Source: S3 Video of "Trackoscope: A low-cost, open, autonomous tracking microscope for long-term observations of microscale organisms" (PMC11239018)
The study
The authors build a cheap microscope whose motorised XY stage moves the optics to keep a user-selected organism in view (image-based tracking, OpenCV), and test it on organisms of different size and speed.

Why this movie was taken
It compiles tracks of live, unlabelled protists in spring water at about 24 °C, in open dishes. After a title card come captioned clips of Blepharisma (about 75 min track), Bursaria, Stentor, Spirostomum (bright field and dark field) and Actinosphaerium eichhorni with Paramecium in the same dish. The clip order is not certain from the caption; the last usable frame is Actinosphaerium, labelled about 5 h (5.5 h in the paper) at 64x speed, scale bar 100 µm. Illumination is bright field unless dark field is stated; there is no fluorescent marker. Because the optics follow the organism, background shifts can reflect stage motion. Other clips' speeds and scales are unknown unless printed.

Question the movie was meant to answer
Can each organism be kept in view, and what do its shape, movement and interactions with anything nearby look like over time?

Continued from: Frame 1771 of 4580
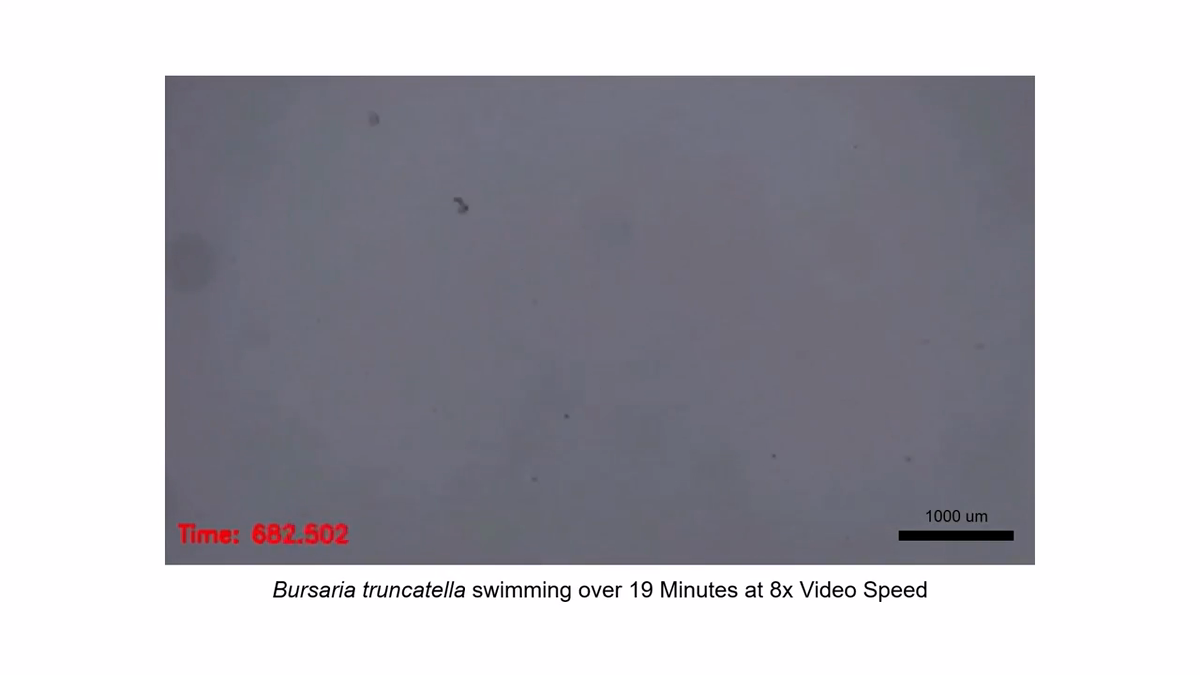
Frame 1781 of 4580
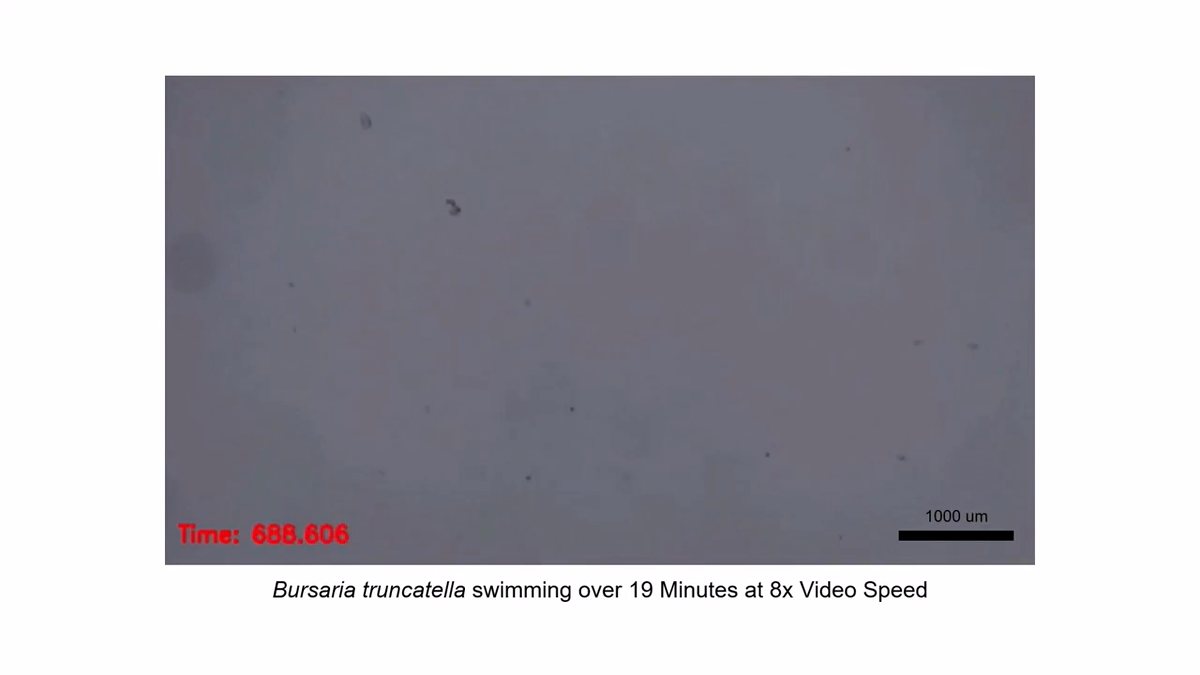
The *Bursaria* is still out of view after another 6 s, so its swimming, shape and direction cannot be read here. No swollen or lysed remains have appeared, and a cell about half a millimetre long would be hard to miss in this field, so it has probably swum beyond the edge.

Most debris shifts together by only about 60 µm, consistent with slight stage motion or a weak current. One dark speck, perhaps 30-40 µm across, does not follow: it moves roughly 120 µm relative to the others, or about 20 µm/s. It is far too small to be *Bursaria*. It could be a small swimming protist, but a particle carried by water at another depth would look the same, and two positions cannot separate these. Several specks sharpen slightly, so a small focus change may account for the new faint ones.

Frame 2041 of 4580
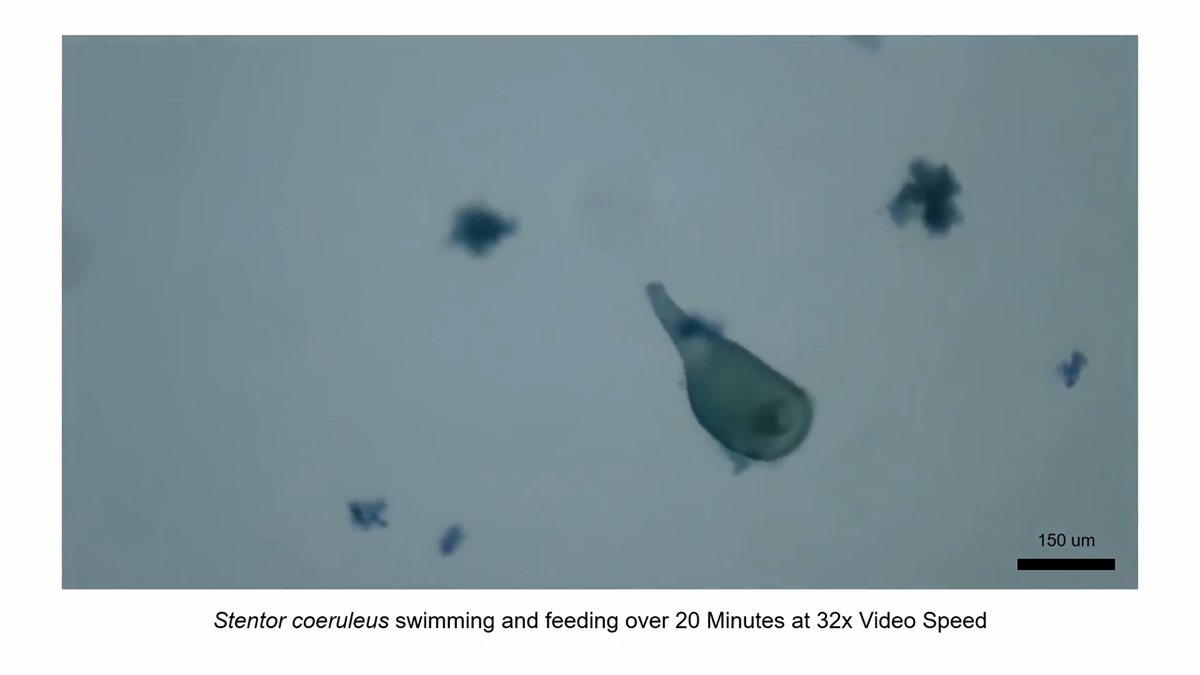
The *Stentor coeruleus* changes from a swimmer into an anchored trumpet, then contracts and re-extends. It absorbs light without stain, as expected from stentorin pigment granules. It first swims as a cone about 260-300 µm long, once appearing round, probably end-on, and it outruns the view briefly. In other work, free swimmers are cones, while trumpets swim slowly or attach to feed [PMC9663998].

It then lengthens to as much as 380 µm with a narrow tail. For about three minutes the tail tip stays within roughly 50 µm of one point among fixed debris while the oral end sweeps through most directions. The holdfast is therefore probably attached, with ciliary thrust swinging the body around it.

After swimming off, it settles with its tail against a small clump. Its mouth end meets one large clump, then swings across to another. While still beside its anchoring clump it contracts to a ball about 180 µm across, roughly half its length. About half a minute later it is a 350 µm trumpet again, pointing nearly the opposite way, its tail tip about 75 µm from before. Myonemes probably drove the shortening; touching the clump could have triggered it, since mechanical stimuli do so in other work [PMC9663998]. No ingestion is visible.

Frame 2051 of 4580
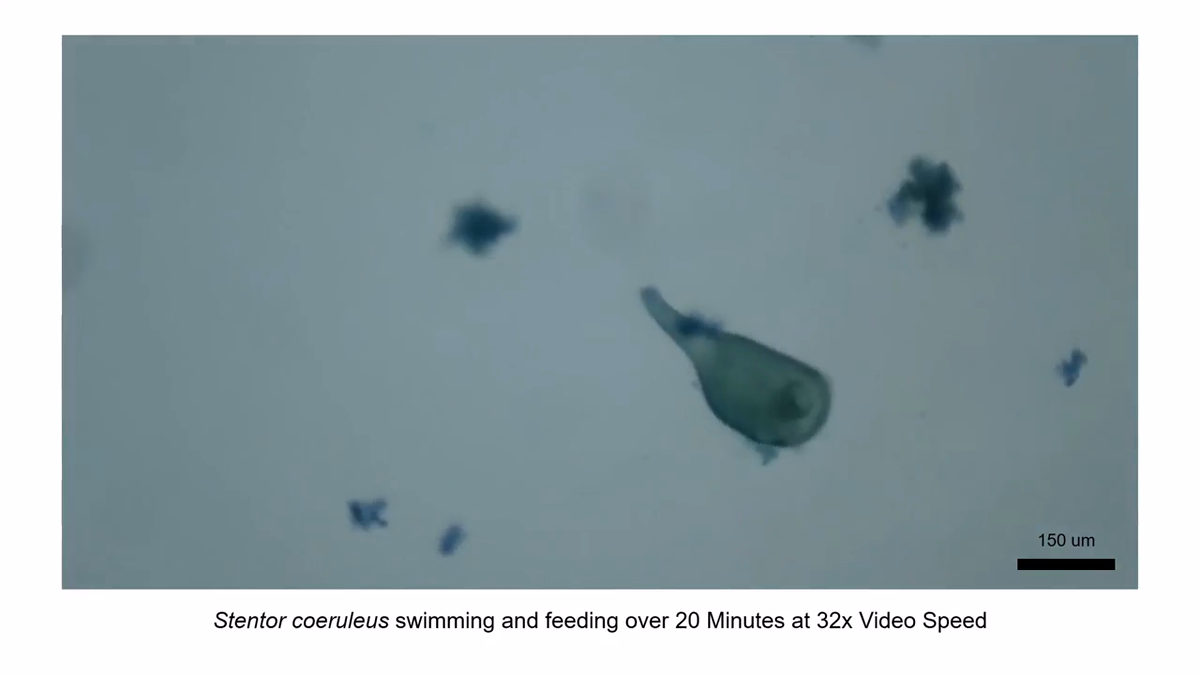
The *Stentor*, now re-extended, is pivoting about its narrow tail rather than swimming off. Measured against the surrounding debris, which stays put, the oral end swings about 50-60 µm, while the tail tip shifts only about 10-15 µm. The axis turns roughly 10-15° as the neck bends slightly. This fits renewed tail anchorage close to the site it held before contracting. The holdfast probably grips the substrate, or the neck is held by the small clump crossing it, which barely moves, while ciliary thrust pushes the wide front sideways. Local myoneme shortening could also bend the neck.

The cell stays extended, about 350 µm long in both views, so it does not contract again here. A flake beneath the oral end travels with it, so it is probably stuck to the surface or held by ciliary flow. Such sweeping could sample fresh water for food, but no particle is seen entering the mouth cavity.

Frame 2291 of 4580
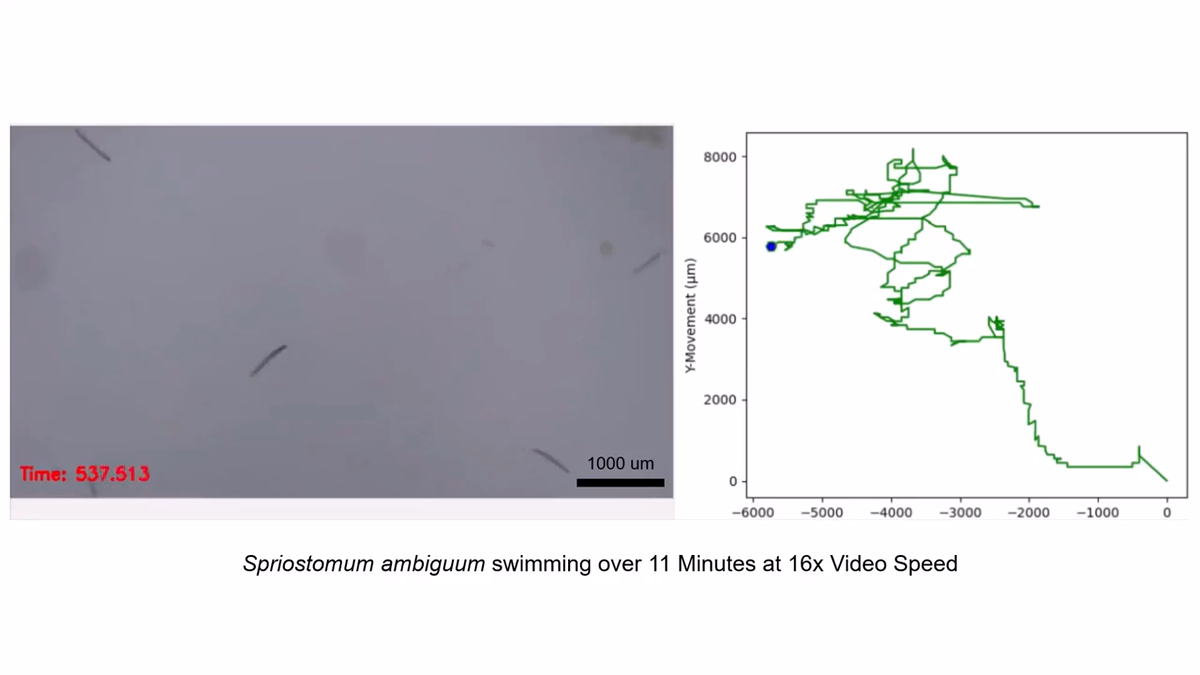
The organism is now *Spirostomum ambiguum*, and this ciliate switches from travelling outward to looping repeatedly over the same area. The stage track puts it about 5.6 mm from its start by 110 s. Over the next 430 s it traces well over 20 mm but gains only about 2.5 mm net. A debris clump, used as a landmark, independently gives roughly 3 mm. Ciliary swimming with frequent turns or reversals probably produces this, and could keep a cell within a patch. The staircase corners are stage steps rather than turns by the cell, and a swap with one of the similar neighbours cannot be excluded.

The rod-like body is straight at some times and curved into an arc at others, so it bends as it steers. Its length stays about 500-650 µm; tilt or bending could explain that range. No view shows the drastic shortening of a myoneme contraction, but brief ones could fall between views. The *Stentor* clip ended without ingestion being seen.

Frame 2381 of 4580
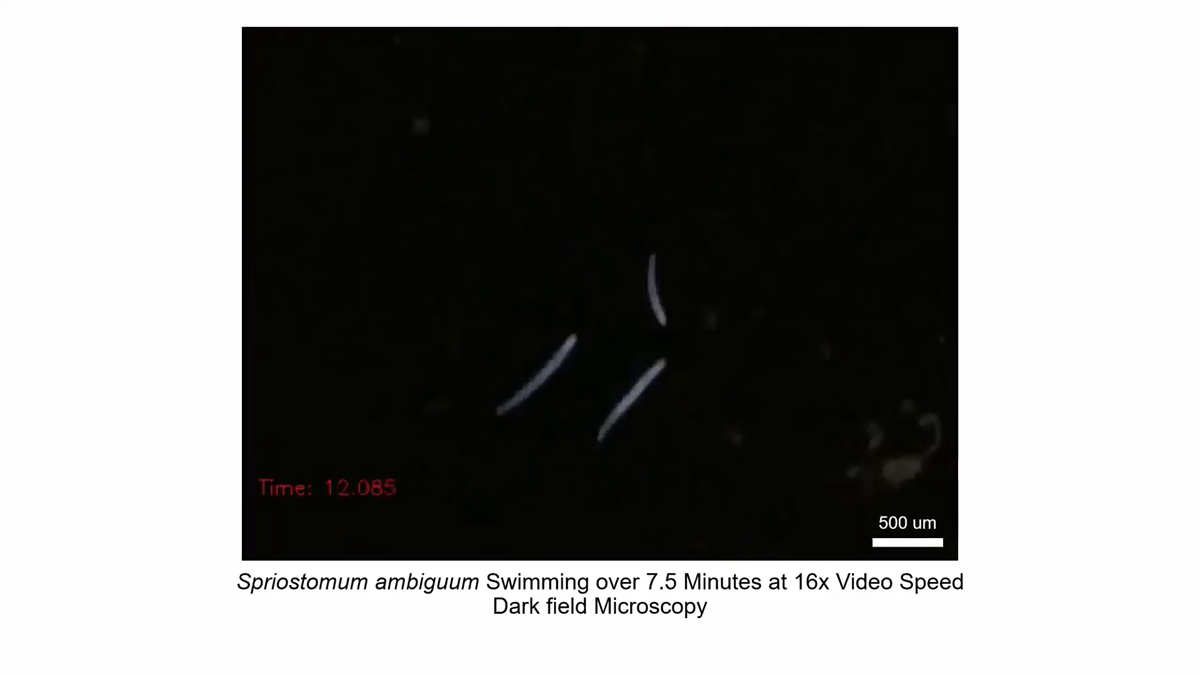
The *Spirostomum* breaks out of its local looping and swims long, smooth runs. By the stage track it goes about 5.8 mm outward in 34 s and another 5 mm in the next 34 s, or about 150-170 µm/s. The earlier path implied nearer 50 µm/s, so this is probably steadier ciliary beating with fewer reversals, which carries the cell to new water. It then sweeps round an arc several millimetres wide and makes a hairpin loop before moving off again. Debris clumps are now in view, but whether they prompt these turns is unproven. At 702 s one cell near the centre is strongly arched while a neighbour is straight; which was tracked is uncertain. No contracted cell is seen.

A new dark-field clip shows three *Spirostomum*, visible because their bodies scatter light. They span roughly 490-770 µm, lie within about a millimetre of one another without touching, and two are nearly parallel. This could be a loose gathering or chance crossing; one view cannot show swimming.

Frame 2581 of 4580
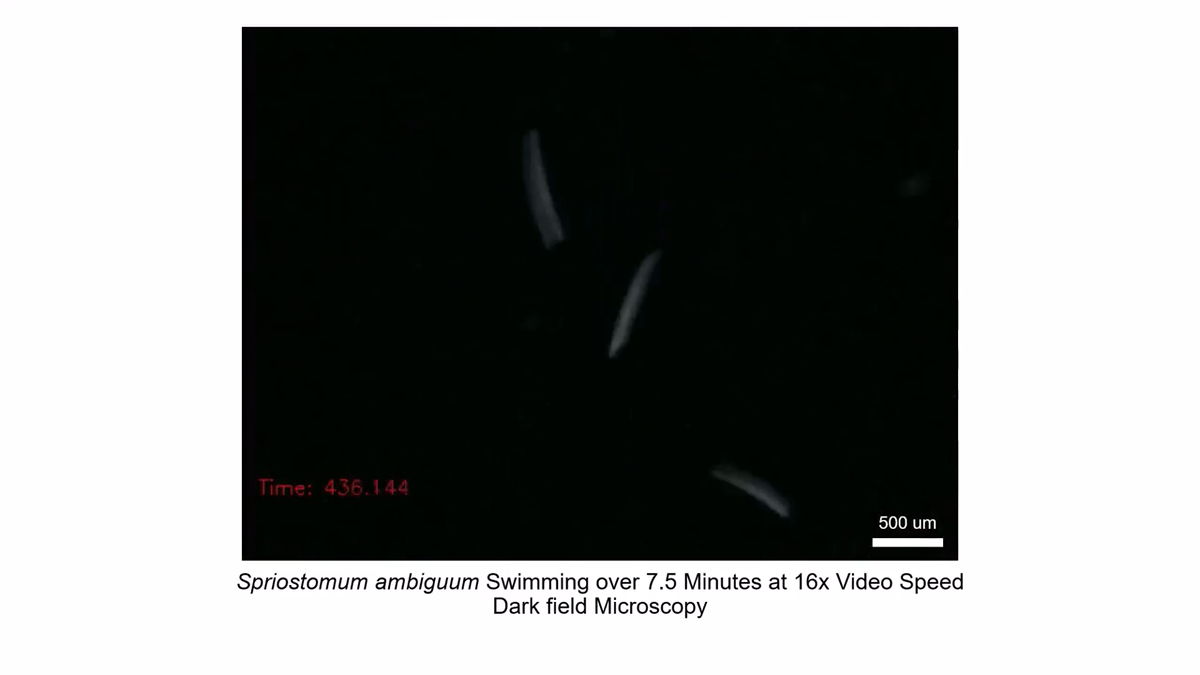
The *Spirostomum* keep swimming as a shifting crowd rather than a fixed group: cells meet, pass and separate over about seven minutes. The debris around them is replaced between views, so the tracked cell, probably the one nearest the centre, is travelling under ciliary power, although its path and speed cannot be read here. It has two neighbours at first, several crowded around it at 65 s, no clear one at 152 s, and five at 360 s. At 65, 100 and 272 s some cells cross or lie along one another, then are apart in the next view. These are therefore brief encounters; touching cannot be told from passing at different depths.

At 100 s the crowd lies beside a debris clump, and at 360 s three cells arch near another, one bent into a hook around its edge. In other work *Spirostomum* eats bacteria, so grazing there is plausible; turning at an obstacle would look similar. The hooked cell still measures at least 650 µm along its curve, so it has bent, not contracted.

Most cells remain long and gently bowed, roughly 600-800 µm. One at 413 s is only about 450 µm long and bright; partial contraction, tilt or a smaller cell could explain it. No full myoneme contraction is seen. The softer outlines at 436 s probably reflect depth.

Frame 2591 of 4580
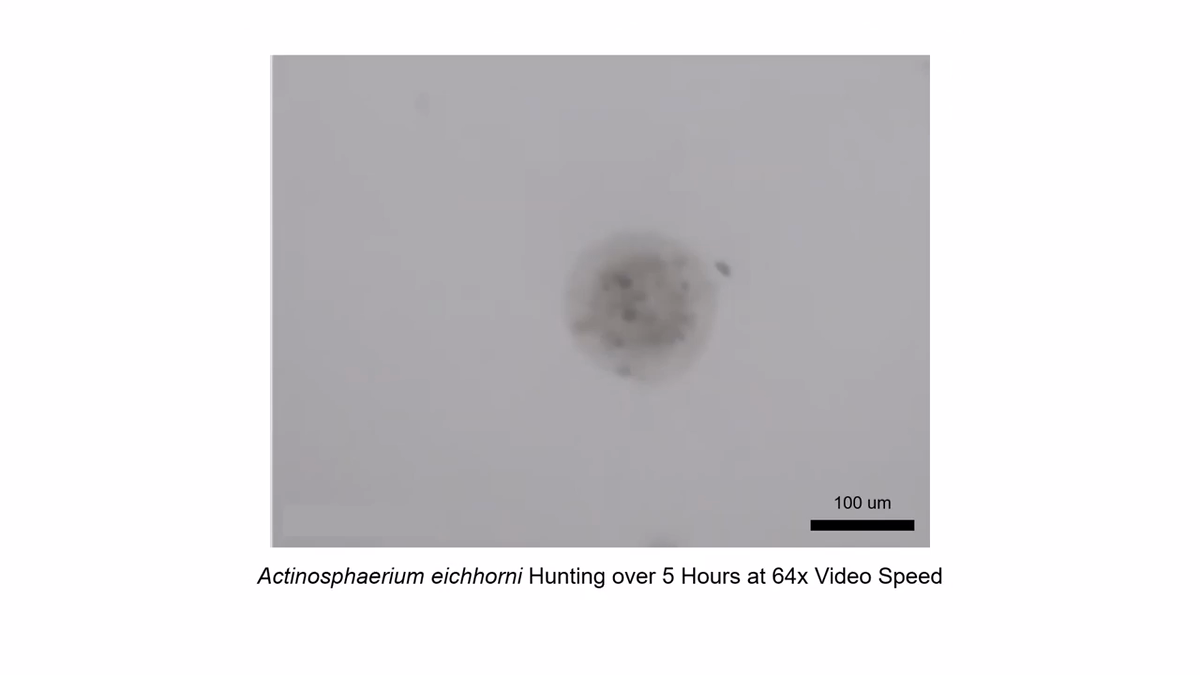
The *Spirostomum* clip ends with two cells apparently lying side by side. At 452 s they form one slender bundle about 1 mm long, with a forked side tip. That exceeds the 600-800 µm of the single cells, so two partly overlapping bodies fit better than one stretched cell. They could be touching, but crossing at different depths would look the same, and this single view cannot show mating.

The hunter *Actinosphaerium eichhorni* now appears, nearly spherical and about 145 µm across. A paler rim surrounds a darker, granular core, matching the vacuole-rich ectoplasm and denser endoplasm known in this heliozoan; the darkest inclusions are probably food vacuoles. The axopodia cannot be resolved here, perhaps because they are too thin and low in contrast. A dark particle about 15 µm long sits just outside the rim and keeps its position over the brief view, so axopodia may hold it, though it could simply rest there. It is too small to be *Paramecium*, and no capture is visible.

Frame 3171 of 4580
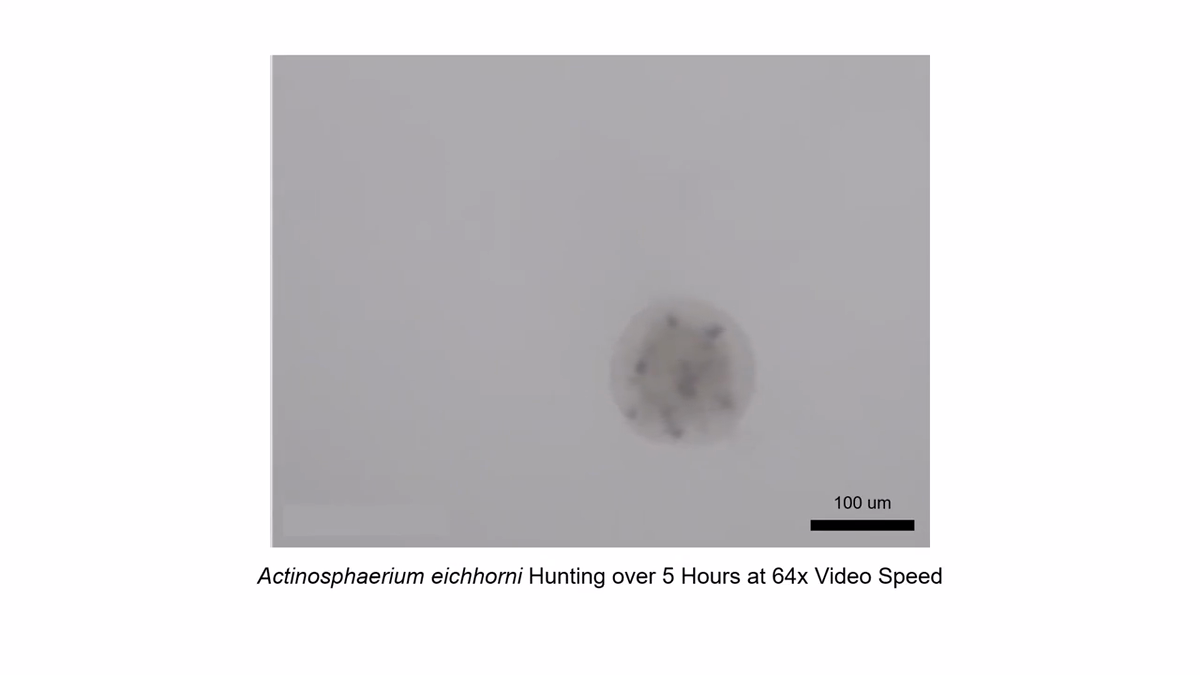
The *Actinosphaerium* takes in the particle that lay beside its rim, which fits its hunting as a largely stationary predator. The particle crosses the rim within a few minutes and keeps moving inward, from about 90 µm to 46 µm from the cell's centre over some 23 minutes, slowing as it reaches the edge of the dark core. It starts beyond the cell's 72 µm radius and moves steadily toward the centre, so axopodia probably drew it in and a food vacuole carried it through the vacuole-rich ectoplasm. A particle pulled across the upper surface would look the same, since depth is not resolved. It is about 15 µm across, far smaller than *Paramecium*; living prey and inert debris cannot be told apart.

The other inclusions change pattern slowly, then stay steadier, with two dark ones remaining in the pale outer ectoplasm through the later views. Slow rolling of the cell or cytoplasmic streaming could explain the rearrangement.

The cell stays nearly spherical. Diameter falls only from about 143 to 139 µm, too little to claim shrinkage. Blurred particles pass without contact, and then the water looks empty, so its own movement cannot be judged.

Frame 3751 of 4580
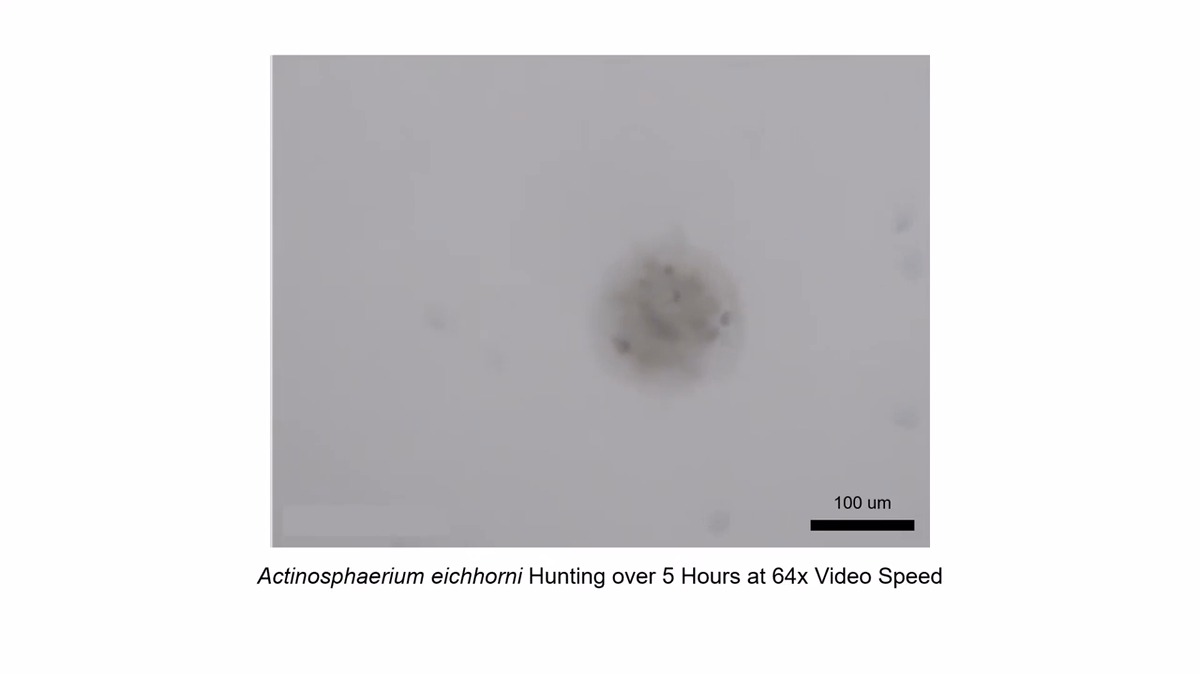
The *Actinosphaerium* is feeding on small particles: three enter it in turn, from different sides. The first appears outside the lower rim and moves from about 83 to 52 µm from the centre while the rim there rises to a point around it. Soon afterward another comes in from the opposite side, from about 115 to 56 µm in some 16 minutes, again with the rim bulging over it. A third approaches from the side, from about 120 to 50 µm in roughly 14 minutes. Because they travel in different directions but each goes inward, a shared current or rolling cannot explain them all. Axopodia probably pull the particles in, and the transient bulges are probably engulfing pseudopods, known in heliozoans from other work. The particles are about 10-15 µm long, so none is *Paramecium*, and whether they are prey or debris is unknown.

The cell remains single, nearly round and about 140 µm across. New arrivals change the pattern of dark inclusions, which are probably food vacuoles; streaming or slow rolling may also move them.

The cell's rim softens midway and only partly sharpens again, so it probably shifts away from the focal plane. This hides some inclusions, so their disappearance does not show digestion.

